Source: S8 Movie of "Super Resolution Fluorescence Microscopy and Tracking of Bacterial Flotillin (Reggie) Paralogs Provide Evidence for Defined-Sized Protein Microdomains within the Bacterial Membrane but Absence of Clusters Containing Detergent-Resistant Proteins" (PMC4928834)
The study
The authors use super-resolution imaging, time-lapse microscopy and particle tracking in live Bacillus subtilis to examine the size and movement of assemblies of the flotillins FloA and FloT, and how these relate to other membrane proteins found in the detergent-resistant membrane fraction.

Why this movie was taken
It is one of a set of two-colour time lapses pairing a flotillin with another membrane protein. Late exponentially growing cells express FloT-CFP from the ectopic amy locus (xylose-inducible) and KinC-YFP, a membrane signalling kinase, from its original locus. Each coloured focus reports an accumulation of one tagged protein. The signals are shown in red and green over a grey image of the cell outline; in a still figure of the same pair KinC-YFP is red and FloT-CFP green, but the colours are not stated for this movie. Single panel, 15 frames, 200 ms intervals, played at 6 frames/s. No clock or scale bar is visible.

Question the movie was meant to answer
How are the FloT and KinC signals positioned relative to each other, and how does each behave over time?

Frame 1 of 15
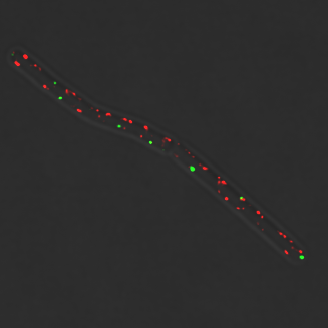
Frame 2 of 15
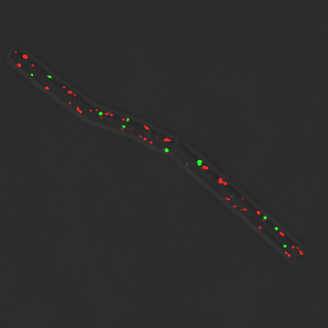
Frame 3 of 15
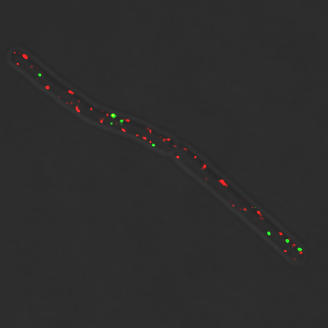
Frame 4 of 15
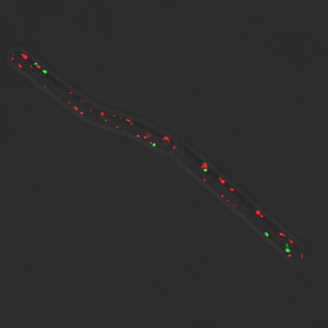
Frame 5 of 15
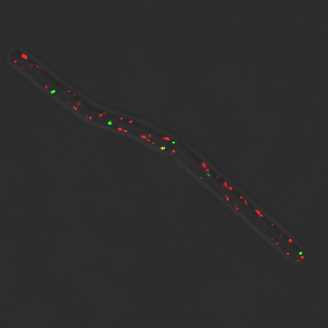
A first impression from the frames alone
The channel identity may be reversed: the sparse, fast foci might be KinC and the numerous, steady foci FloT. The movie shows a numerous, site-stable population and a sparse, fast-changing one. The notes call the sparse one FloT from the published still, but this movie's colours are not stated. Two things sit awkwardly with that choice. FloT is xylose-induced from an ectopic locus while KinC is expressed from its own locus, so one might expect FloT to be the more numerous. The summary also records that FloT foci in the companion FloT-YFP movie mostly persist over 400 ms, which resembles the numerous population here. Swapping the channels would remove both puzzles and reverse the conclusion about which protein is mobile. Against a swap, CFP is often dimmer and less photostable than YFP, so sparse, declining foci could well be FloT-CFP, and expression level need not set the number of foci.

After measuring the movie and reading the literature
The movie's two colours are probably not swapped
In this bacterial movie the plentiful red spots behave like the kinase KinC filmed alone and unlike the flotillin FloT filmed alone, so the two colours were probably not exchanged, although why the few green spots come and go so fast remains unexplained.

The question is whether the two proteins were exchanged, so that the numerous, steadier foci are FloT and the few fleeting ones KinC. The decisive test, raw channel metadata, is unavailable; what follows is inference from one movie of one chain.

The description is right. Red has 28-45 foci per frame, green 2-11 and fading. After 200 ms, 35% of red foci but only 2 of 68 green foci have a successor within 1.5 px, at every display threshold tried. The green foci belong to the cell: 69 of 70 lie inside it. Red is steady only by comparison.

The swap does not follow. At 400 ms FloT-YFP alone persists at 0.74, KinC-YFP alone at 0.34, and S8 red at 0.24. Pixel correlations tell the same story: 0.76, 0.43 and 0.44. Unknown pixel size cannot reverse this, since FloT-YFP at a 1 px radius (0.62) still exceeds S8 red at 3.5 px (0.53). Nor does the two-colour display erase stable foci: in S10 both colours hold about 0.7. Swapping would also make green a KinC far less stable than KinC alone.

Labelled stills agree. Both stills of this pair, Fig 6C and S5D Fig, show KinC-YFP red and FloT-CFP green. S6E Fig shows the same field as S9, with FloT-CFP green, and there too it is the less persistent colour (0.14 against 0.58). FloT-CFP was induced with only 0.01% xylose and described as low level, so scarcity is no puzzle. Against this, the paper reverses colours for two other pairs. I put no swap at about 90%.

Why green is fleeting is untested. I first read it as occasional detection of fixed sites, because red thinned to the green counts scores about as low at one frame's lag. That reading was weakened when I followed sites across the whole movie: green sites recur 4 times in 612, thinned red 14 [7-26]. Faint CFP picked up near threshold remains my leading guess, but brightness did not predict persistence, and FloT-CFP in S10 looks stable. Real movement or turnover stays possible. The pattern appears in 2 of 3 other FloT-CFP movies opened.

So the reader noticed a genuine mismatch: the paper says KinC moves faster than FloT, while S8 displays the reverse. Exchanging the colours does not repair it. S8 alone should not be used to rank their mobility. A FloT-CFP-only strain at these settings, or filter metadata, would settle the matter.

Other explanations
1) Colours swapped (about 7%). For: legend silent; green does not persist like FloT-YFP. Against: red would be FloT at 0.24 rather than 0.74 over 400 ms, and green would be KinC at 0.03 over 200 ms although KinC-YFP alone holds 0.34 over 400 ms. About 3% is left for other mislabelling.
Within no swap, for the cause of fleeting green:
2) Dim CFP: peaks picked near threshold from faint or diffuse in-cell signal, plus bleaching (leading guess, about 55%). For: green declines; low induction; repeats with CFP in S7 and S9. Against: persistence is flat over green brightness (0.04/0.05/0.00 by tercile, 23 in each outer third) and over threshold; S10 shows stable FloT-CFP.
3) Intermittent detection of fixed FloT sites (about 15%). For: lag-1 thinning control. Against: sites do not recur over the movie as thinned red does (4 vs 14 [7-26]). This weakens my first reading.
4) Real fast movement or subunit turnover of FloT-CFP (about 20%). For: in-cell, non-recurring foci; excess at 6 px only; S1 text reports exchange within a few seconds. Against: FloT-YFP in S3, S10, and the paper's FloT diffusion of 0.004 um2/s, which predicts under 0.1 um in 0.2 s.
5) Camera noise alone: excluded (69 of 70 in cell). Bleed-through: 6 of 70 green within 2.5 px of red versus 4 of 70 against red seven frames away, so unlikely. About 10% stays undecided.

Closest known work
PMC4928834 (source, opened): nearest. Same pair, same colours in both stills, KinC-YFP faster than FloT. Left as new: only that S8 displays the opposite order of persistence, an unexplained inconsistency in one movie.
PMC4409396 (passages opened): about 6 FloT and 13 FloA foci per cell; FloT more abundant yet in fewer foci. Same: abundance does not set focus number. Differs: GFP/mCherry/PALM, FloT with FloA.
PMC3072413 (passages opened): CFP and YFP bleach differently by medium and CFP brightens under YFP excitation. Same: label-dependent signal for this pair. Differs: mammalian cells; does not show the S8 effect.
PMC7360373 (two passages opened): flotillins and membrane fluidity; nothing found on this question.

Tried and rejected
Swap, judged against S3 and S4 (rejected; radius, threshold and pixel-correlation checks agree). Camera noise, duplicate frames, drift, bleed-through. My own first account, intermittent detection of stable FloT sites: supported at lag 1 but contradicted by all-lag recurrence, so lowered. Focus brightness as the cause: flat in S8 green, few foci. 'CFP is always fleeting': rejected by S10. Focus density as an identity test: FloT-YFP 4.2 and KinC-YFP 3.5 per 1000 cell px, uninformative.

